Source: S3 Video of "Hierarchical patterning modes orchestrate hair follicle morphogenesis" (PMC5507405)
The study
The authors culture pieces of dorsal skin from mouse embryos, raise or block signalling pathways (FGF, BMP, WNT, TGFβ), and follow epidermal gene expression and the arrangement of dermal mesenchymal cells.

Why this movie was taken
To test a local source of FGF protein. E12.75 TCF/Lef::H2B-GFP dorsal skin explants were laid dermis side down on beads soaked in recombinant FGF9 or, as control, bovine serum albumin (BSA). The reporter gives nuclear GFP (green), used here to see dermal cells. Left panel: BSA bead; right panel: FGF9 bead. The dark rounded area in each panel is presumably the bead; it is not labelled. The printed clock runs from 0 to 2880 min (48 h); with 289 frames this is about 10 min per frame, if evenly spaced. Scale bars 100 µm.

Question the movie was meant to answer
How are the GFP-positive cells arranged around each bead over time, and does this differ between FGF9 and BSA?

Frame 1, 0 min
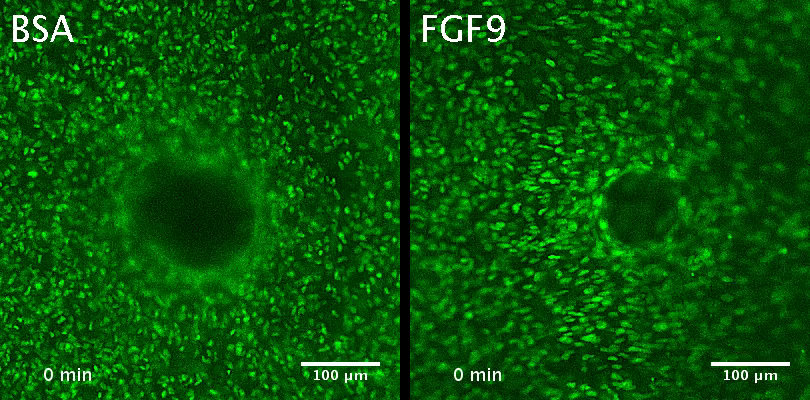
The dermal mesenchyme of this E12.75 back skin is still a dispersed cell population under a sheet of epidermis, at about the stage just before the first hair follicles form. In developing skin generally, epidermal placodes release FGF20, and mesenchymal cells beneath them gather into dermal condensates. FGF9 belongs to the same ligand subfamily and acts largely through mesenchymal FGF receptors, so the soaked bead stands in for a placode: a point source placed directly against the dermis. The test is whether FGF protein alone can make these cells gather, with BSA controlling for the bead's physical presence. TCF/Lef::H2B-GFP reports WNT/β-catenin transcription, but the stable histone tag makes it useful here mainly for following nuclei.

At time zero, GFP-positive nuclei are spread through both explants with no compact cluster. Nuclei hug part of the FGF9 bead's edge, probably because tissue is draped against it, since little time has passed for recruitment. The BSA bead has a blurred halo, likely out-of-focus cells pushed up around it. Beside the FGF9 bead, many nuclei are elongated and share an orientation, which may reflect regional tissue organisation or stretch. The panels therefore start unequal, also in apparent bead size and focus, so each bead's change over time matters more than this snapshot.

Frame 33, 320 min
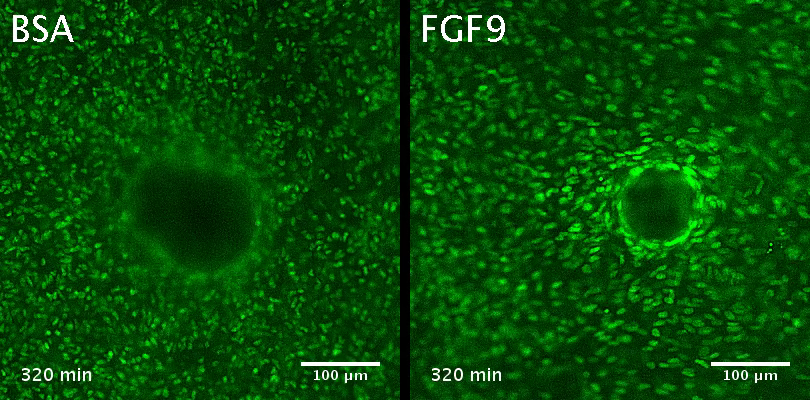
Dermal cells are beginning to pack around the FGF9 source, while those beside the BSA bead remain dispersed. The partial collar of nuclei at the FGF9 bead closes into a nearly continuous rim by about 110–160 min, then becomes brighter and thickens to roughly 20 µm by 320 min. Many of its nuclei lie flattened along the bead surface, as expected if arriving cells spread against it and crowd together. The BSA bead gains no such rim, and its blurred halo fades, so bead contact alone does not explain the packing. In E13.5 dermis, FGF9 beads likewise raised cell density within 15 µm in 3 h (PMC6107334).

About five hours is short for proliferation to build this collar, and cells do move in: averaged over all sides, nuclei within 120 µm approach the FGF9 bead at 1–2 µm/h, against about 0.1 µm/h at the BSA bead. The approach is lopsided, because the FGF9 explant also slides past its bead: cells on the left close in at 4–5 µm/h while those on the right fall behind. FGF receptor signalling may guide cells or just raise motility until they are retained; in culture FGF9 sped migration with or without a gradient (PMC6107334). Some early closure may be tissue settling into focus. The brighter rim need not mean higher WNT activity: crowding and focus also raise H2B-GFP signal.

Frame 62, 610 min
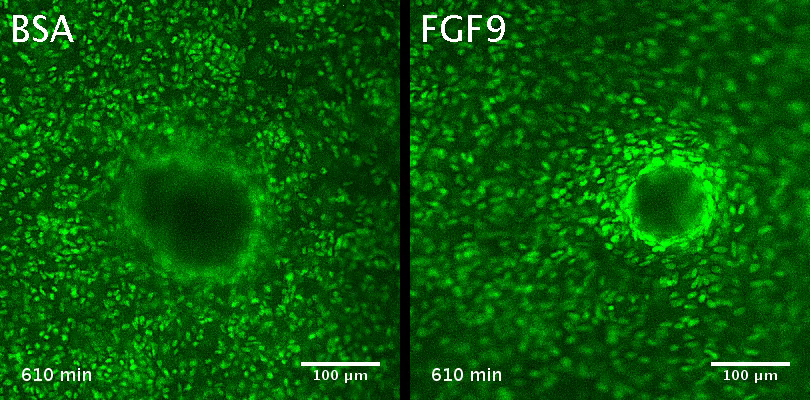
Dermal cells keep accumulating around the FGF9 source. The collar, still thin along much of the bead at 420 min, becomes a dense, multilayered sheath about 30 µm deep by 610 min, with closely packed nuclei extending outward on the upper and left sides. Recruitment is now at its strongest: nuclei 60–120 µm from the bead approach it at about 3 µm/h on average, four in five of them moving inward, while those around the BSA bead show no consistent approach. Below the FGF9 bead, nuclei become sparser just outside the collar, as expected if cells are drawn in faster than they are replaced, although outlying nuclei are also blurring, so some of the loss may be focus. Direct FGF receptor signalling is the likely driver. Individual paths wander far more than they advance, so directed migration and random movement with retention both remain possible.

Cells around the BSA bead build no comparable collar; its hazy edge brightens at 610 min along with the whole panel. Away from that bead, however, small groups of nuclei tighten from about 510 min, most clearly above it and to its upper right. These may be early dermal condensates forming at the skin's own signalling sites, suggesting that the control tissue remains competent to aggregate.

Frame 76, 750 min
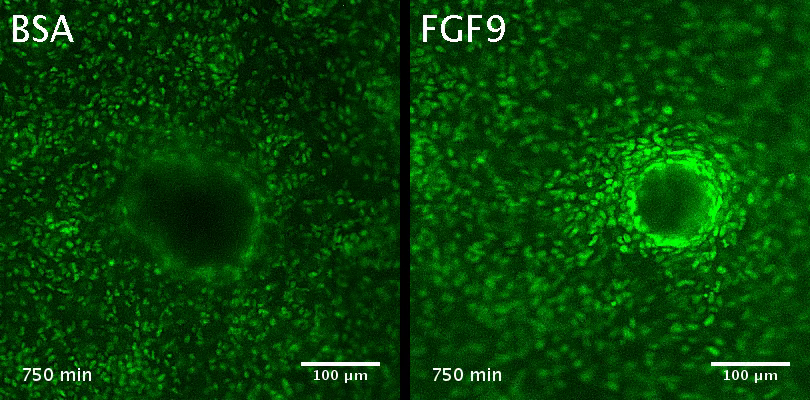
The cells around the FGF9 source are still being recruited at much the same pace, and they also pack more evenly. The collar deepens from about 32 to 38 µm, at least as fast as before, and nuclei around it approach the bead at about 1.5–2.5 µm/h. Its thinner right side gains several layers by 750 min, while the loose nuclei above and to the left sit closer to the bead. Inner nuclei lie flattened along the bead and many outer ones are rounder, probably because early arrivals are pressed and spread against the surface while later ones pack behind them. The sparse zone below persists, consistent with local cells being drawn in and held. I see no clear radial files of nuclei pointing at the bead, so directed migration and random movement with retention both remain possible.

The BSA bead still recruits no collar. That whole panel dims, so its fainter nuclei need not mean cell loss or lower WNT activity. The groups above and to the upper right of the bead stay in place, which strengthens the case for early condensates, although placodes are not visible here.

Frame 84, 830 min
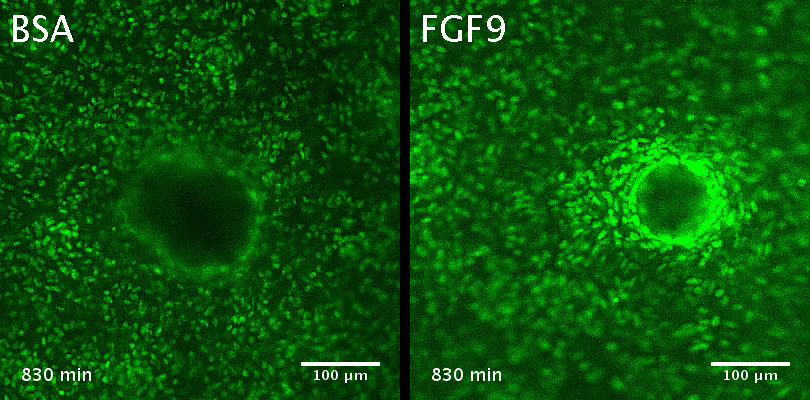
The dermal cells around the FGF9 source hold their collar over these 80 min, with little measurable change in its depth or density. The inner nuclei seem to merge into an almost continuous band, most clearly along the right and lower bead surface, but the whole panel brightens by about a fifth and the collar does not gain on its surroundings. Cells are still arriving, unevenly: tissue on the left and above closes on the bead at about 2–4 µm/h, while that below hardly approaches on average and that on the right falls behind as the explant slides past. Looser cells flanking the left side fit incomplete recruitment there.

The sparse zone below neither refills nor clearly expands, so its supply of nearby cells may be running low. One compact bright body there, possibly a dying cell, shifts about 5 µm, mostly toward the bead and with its neighbours, so that patch may be carried inward as tissue and not only cell by cell.

The BSA bead still gathers no collar, and the group above it persists. The upper-right group looks looser by 830 min, so I am less confident that it is a condensate.

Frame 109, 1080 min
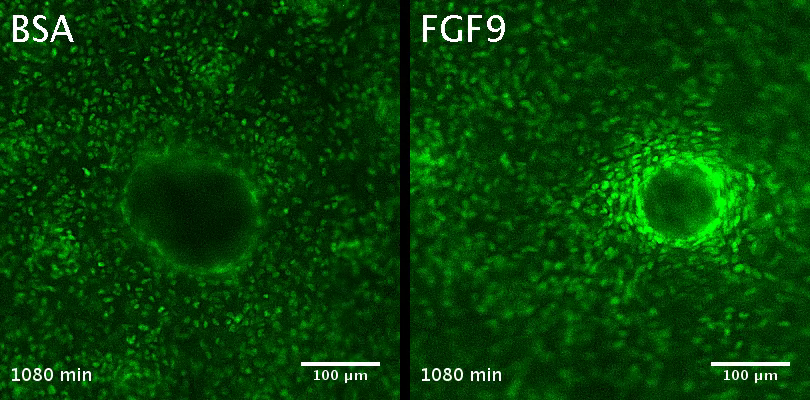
The aggregate around the FGF9 source is approaching a steady state: dermal cells stay packed there and rearrange, while the collar deepens by only a few micrometres in about four hours. Nuclei above the bead line up in arcs parallel to its surface, and those on the left draw into a denser, tapering flank. Arrivals have slowed without stopping, with surrounding nuclei approaching at about 0.5–1 µm/h. Below the bead, the compact bright body comes about 20 µm closer, and some flattened nuclei appear just below the collar from about 1000 min, slightly softening the sparse zone. Continued retention with fewer arrivals would explain this, perhaps because nearby cells are depleted, crowding slows them or FGF9 is running down. The rim's dimming at 1080 min accompanies panel-wide dimming, so it need not mean cells are leaving or WNT activity is falling.

Far to the left of the FGF9 bead, a separate bright group becomes evident by 1000 min and persists, possibly an endogenous condensate. The BSA bead still has only a thin, hazy edge without layered nuclei. The group above it remains, and another to its left stays recognisable though looser by 1080 min, so aggregation in control skin occurs away from the bead.

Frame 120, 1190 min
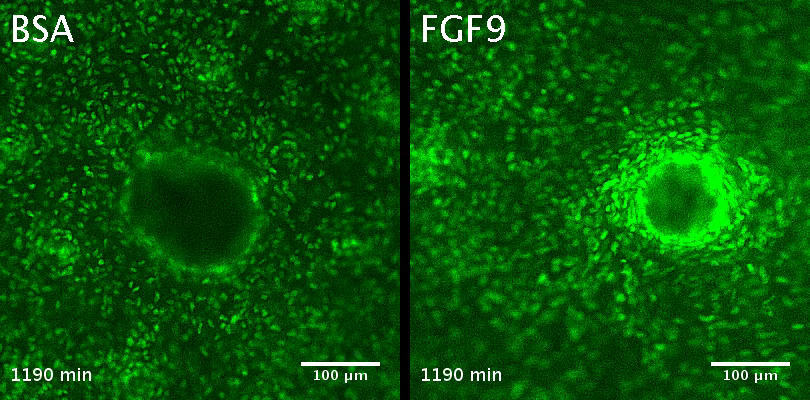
The dermal cells around the FGF9 source hold the aggregate and keep tightening it, with little outward growth. The loose, tapering left flank becomes more compact by 1190 min, and nuclei on the right and just below the bead sit in closer layers that follow its curve. This continues the shift from recruitment to retention, probably through confined movement and cell-cell crowding while FGF signalling persists. The brighter inner rim is weak evidence for new arrivals, since its brightness rises and falls with the whole panel. Below, the tissue remains sparse, and a short cluster of elongated nuclei at its left border barely moves, so not every cell near the bead is being drawn in.

The BSA bead still has only a hazy edge. Small groups above it and to its left and right persist, with another far below and to the left. Their separated positions fit endogenous condensates, though only an epidermal marker could link them to placodes.

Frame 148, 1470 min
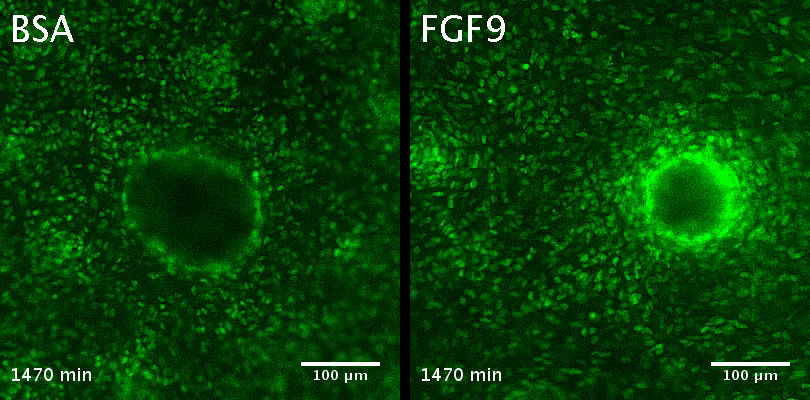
The dermal cells around the FGF9 source stay aggregated for nearly five more hours, with no sustained widening although cells still drift in. Surrounding nuclei approach at about 1 µm/h, faster than at the BSA bead, yet the collar's edge stays about 45–47 µm from the bead. The newcomers therefore probably pack more densely, or over the bead, whose interior brightens relative to the tissue. Nuclei remain in curved layers through 1420 min, while the left flank loosens and extends toward the lower left from about 1330 min, so the tightening noted at 1190 min was not lasting there. Persistent FGF receptor signalling and cell-cell crowding probably retain most cells while still letting them move.

The apparent thinning of the collar at 1470 min is abrupt and coincides with distant nuclei sharpening and the panel dimming, so it is a focus and brightness change, not dispersal. This plane shows many dermal cells beyond the collar, which weakens my earlier idea that recruitment slowed because nearby cells ran out. The patch directly below stays sparse, so depletion there may still be real.

The BSA bead keeps only a thin edge. The group above it persists as a rounded cluster, as does the one far left of the FGF9 bead, consistent with stable endogenous condensates.

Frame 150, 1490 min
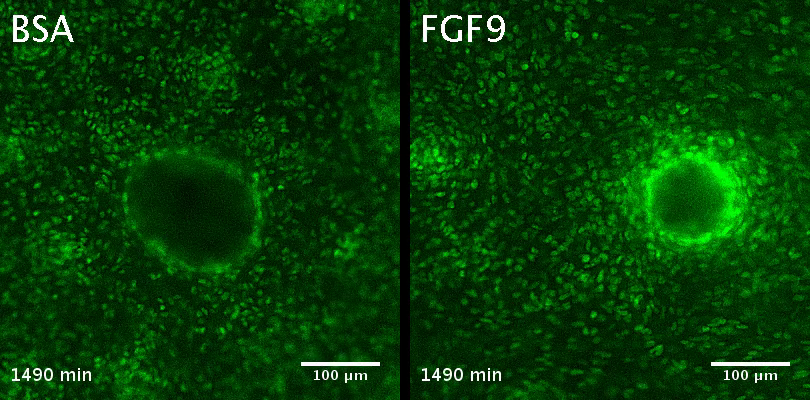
The dermal cells around the FGF9 source hold their aggregate over these 20 minutes, with no clear gain or loss. Nuclei still ring the bead in crowded layers, with looser cells outside. The inner band looks slightly narrower at the upper right, but nuclei below and to the right of the bead fade as well, so focus is a likelier cause than cells leaving. Surrounding nuclei shift only slightly and show no shared movement toward or away from the bead, which fits retention with local jostling; so short an interval cannot exclude slow recruitment. The patch below stays sparse.

Cells at the BSA bead still form only a thin edge. The cluster above it persists, as does the one far left of the FGF9 bead, so the difference between the two beads is unchanged.

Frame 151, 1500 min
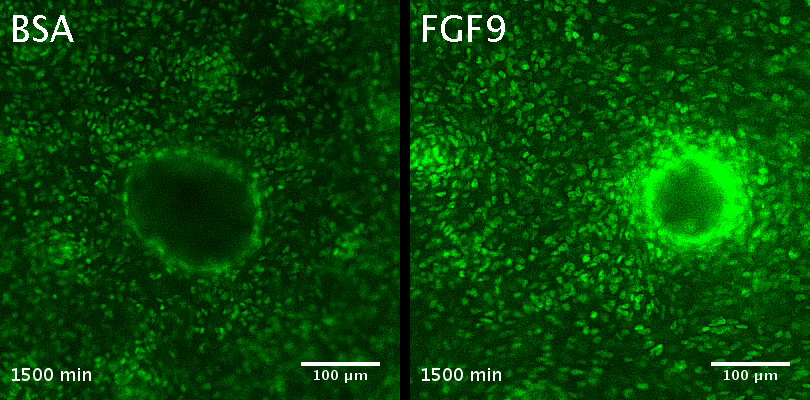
The dermal cells keep their arrangement around the FGF9 source over these 10 minutes; the collar looks thicker, but probably not because cells arrived. The whole panel brightens at once, including the bead interior and distant nuclei, and the crowded inner layers merge into a nearly saturated band. Recognisable nuclei above the bead and to its lower left stay almost where they were, with no shared inward movement. Such a sudden, panel-wide rise is also too fast for new H2B-GFP synthesis, so it says nothing about WNT activity.

The jump does confirm that the aggregate is still intact, with packed cells all round the bead and looser ones outside, and the patch below still sparse. Relative to the tissue around it, the collar is no wider than before.

Cells at the BSA bead still form only a thin edge, and the cluster above it persists.

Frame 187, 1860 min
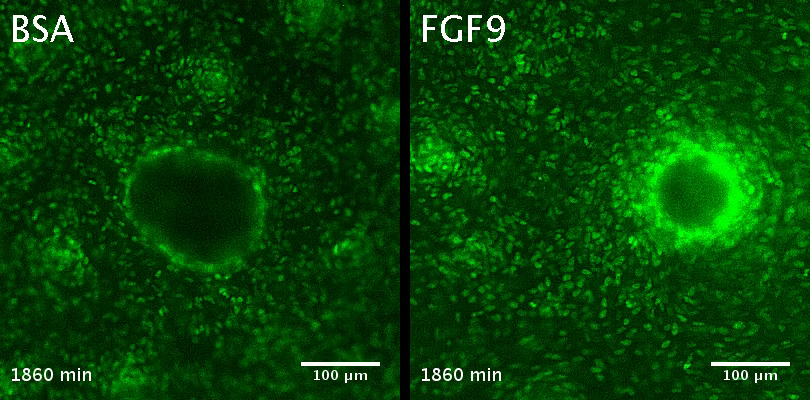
The dermal cells around the FGF9 source keep their aggregate for another six hours and rearrange within it, with no sustained widening. Around 1740–1800 min nuclei at the upper right lie in arcs parallel to the bead, and by 1860 min the collar below is somewhat fuller, while looser cells still flank the left. Surrounding nuclei now approach at only about 0.3–0.5 µm/h, no faster than around the BSA bead, so FGF9-driven recruitment has largely ended and retention with local shuffling dominates. Elongated nuclei at the lower left form short, steep rows for several hours, but they do not visibly stream into the collar. Distant nuclei stay in focus and about as dense as before, so the surrounding dermis is not being visibly emptied.

Farther from the bead, below the far-left cluster, a second group of nuclei begins to gather, probably another endogenous condensate.

The BSA bead's edge becomes more continuous but stays thin. Meanwhile the cluster above it rounds up, with nuclei curving around a compact core, and the groups to its left and right persist. This strengthens the case for endogenous condensates and shows that control cells can aggregate, just not at the BSA bead.

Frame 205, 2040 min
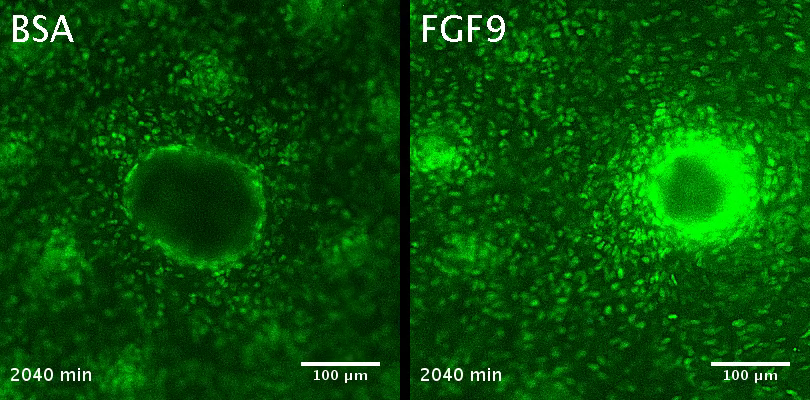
The dermal cells around the FGF9 source remain tightly aggregated, and the collar probably fills in modestly on its lower and right sides over these three hours. Nuclei below the bead pack into a more continuous band by 1950 min, when the panel is not especially bright, so that filling is credible. The much broader band at 2040 min is less so: the bead interior and distant nuclei brighten too, and saturation merges the layers. Outside the band, nuclei on the left and right lie in loose arcs around the bead, as crowded cells would if held there by continued FGF signalling and contact with neighbours. The elongated cells at the lower left still show no clear streaming inward, and the tissue directly below stays sparse.

Cells at the BSA bead form only a thin edge. The clusters above it and to its left persist. The group to its right looks diffuse from about 1980 min, but nuclei far from that bead blur across the whole panel while those beside it stay sharp, so this is a drift in focus and no evidence that the group is loosening.

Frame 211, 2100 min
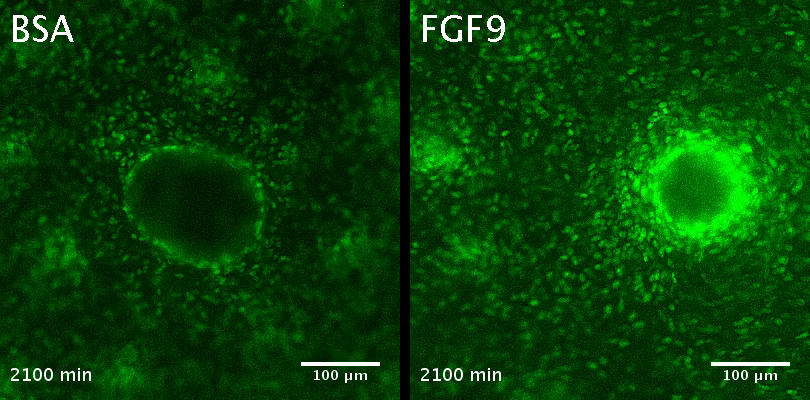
The dermal cells around the FGF9 source hold their aggregate over this hour, and the narrower-looking collar is probably not dispersal. The saturated band shrinks by 2060 min, broadens again at 2070 min and then recedes to 2100 min, which is too erratic for cells leaving and returning. Tissue far from the bead dims by nearly a fifth in the same frames, and relative to it the collar's edge stays about 52 µm from the bead, so a drop in signal accounts for the change. With less saturation, crowded nuclei can be made out at the collar's outer edge, supporting the view that the very broad band at 2040 min was not a burst of recruitment.

Recognisable nuclei above the bead and to its lower left shift only slightly, with no shared movement inward or outward, as expected for retained cells jostling locally. The patch below stays sparse.

Cells at the BSA bead still form only a thin edge. The cluster above it dims and blurs along with its panel but keeps its position, so it has probably not dissolved.

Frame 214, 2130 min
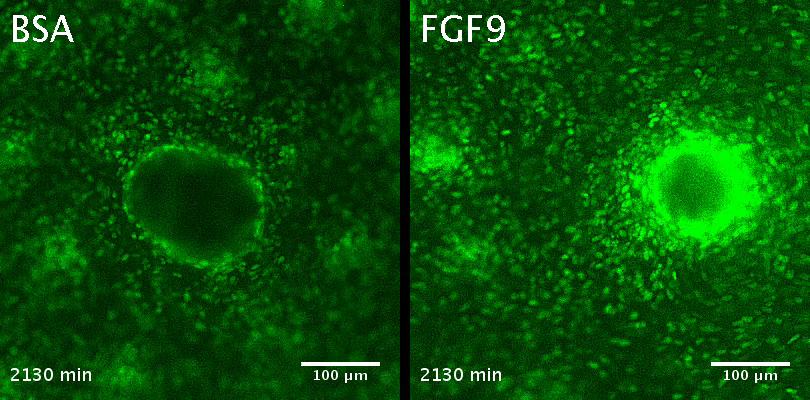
The dermal cells around the FGF9 source keep their aggregate over these 30 minutes, with no convincing recruitment. The collar seems to thicken abruptly at 2120 min, most on its right side, and stays broad at 2130 min. However, the bead interior and distant nuclei brighten in the same step, and the saturated band spreads over the zone where crowded nuclei could already be made out at 2100 min. A signal or focus change therefore explains this better than a wave of arriving cells or new reporter synthesis.

The small group of nuclei above the bead and the short rows to its lower left stay almost in place, with no shared inward movement, consistent with cells being retained in a crowded aggregate, probably under continuing FGF signalling. The patch directly below remains sparse.

Cells at the BSA bead still form only a thin edge, now more clearly beaded with individual nuclei. The cluster above it persists, so the contrast between the beads is unchanged.

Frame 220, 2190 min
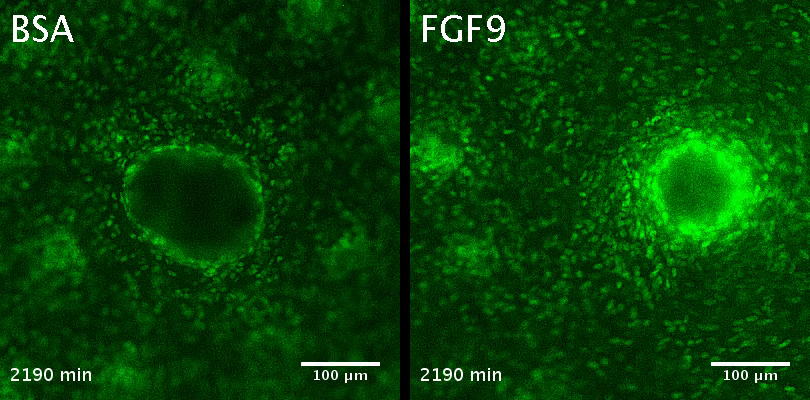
The dermal cells around the FGF9 source keep their aggregate over this hour, with no clear recruitment or dispersal. The saturated collar narrows slightly, broadens again by 2160–2170 min, then shrinks to 2190 min as the bead interior and distant nuclei dim with it. Cells would not leave and return that fast, and stable H2B-GFP would not be lost and remade, so a signal or focus change is the likely cause. With less saturation, crowded nuclei again show at the collar's outer edge, in layers curving around the bead, so the packing itself persists.

The group above the bead and the short rows to its lower left shift only slightly, without streaming inward. This fits local jostling of retained cells, probably under continued FGF signalling. The patch below stays sparse.

Cells touching the BSA bead still form only a thin edge, with scattered, unlayered nuclei outside it. The cluster above persists.

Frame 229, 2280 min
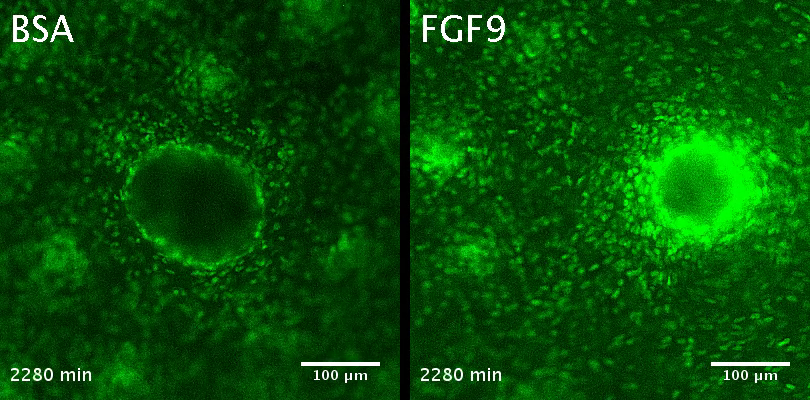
The dermal cells around the FGF9 source stay packed over these 90 minutes, with no convincing new recruitment. The saturated collar broadens at 2200 min, narrows by 2220 min, then broadens again from 2250 min, each time with the bead interior, so signal or focus explains most of its apparent growth. Nuclei on the left flank look rounder and more separate by 2280 min, while the elongated rows at the lower left become less distinct. Cells may be reorienting locally, or a slightly different layer may be in view; neither shows streaming toward the bead. The patch below stays sparse, consistent with retention under continued FGF signalling.

Away from the FGF9 bead, the far-left cluster persists and the one below it becomes more distinct, so endogenous aggregation probably continues in this explant too. Cells at the BSA bead still form only a thin edge, and the group to its right remains recognisable.

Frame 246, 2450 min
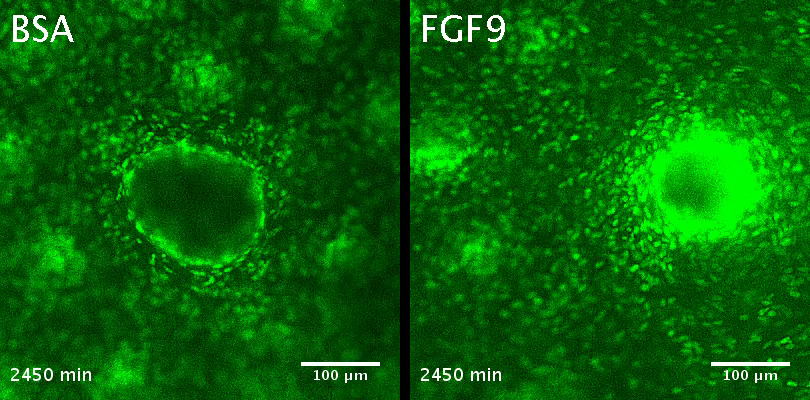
The dermal cells around the FGF9 source stay aggregated, with no clear new recruitment. The dark bead profile seems to shrink, most strongly at 2450 min, but it reopens at 2420 min when the panel is dimmer, and relative to the surrounding tissue its size hardly changes between 2280 and 2450 min. Panel-wide brightening therefore explains the shrinkage better than cells creeping over the bead. The outer collar barely widens. Looser nuclei on the left and lower left become a little more crowded, without clear streaming inward, which still favours retention over renewed recruitment.

Next to the BSA bead, cells rearrange without building a dense collar: nuclei at its left edge and above it become more elongated and lie along the surface, probably spreading against it, while the group at its upper left loosens. The BSA panel brightens strongly too at 2450 min, so the brighter edges need not reflect cells or WNT activity. More distant clusters in both explants persist, as expected of endogenous condensates.

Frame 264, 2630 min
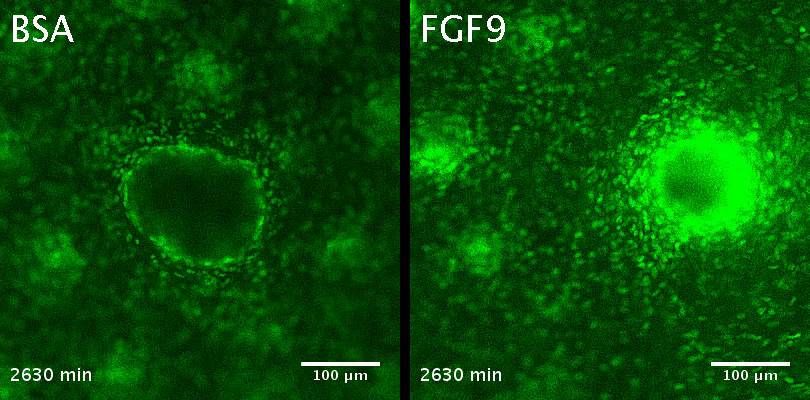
The dermal cells around the FGF9 source hold their aggregate for another three hours, shuffling locally without clear recruitment or dispersal. The saturated collar is narrower at 2510 min, broader by 2540–2600 min and narrower again at 2630 min, and the bead interior follows the same swings, so they are signal or focus changes, not cells coming and going. Beneath the swings, the dark bead profile does lose about a third of its area relative to the surrounding tissue and stays offset toward the lower left. Cells piling up over the bead would explain that, as would scattered light from a thicker aggregate or a tilted plane. On the left flank, separate nuclei stay crowded in loose arcs, and some at the lower left line up along the collar instead of pointing into it, as expected of retained cells. The patch below stays sparse.

Cells at the BSA bead keep a thin edge, with unlayered nuclei loosely scattered above it. The clusters in that explant dim with the panel but hold their positions, as do the two left of the FGF9 bead, consistent with stable endogenous condensates.

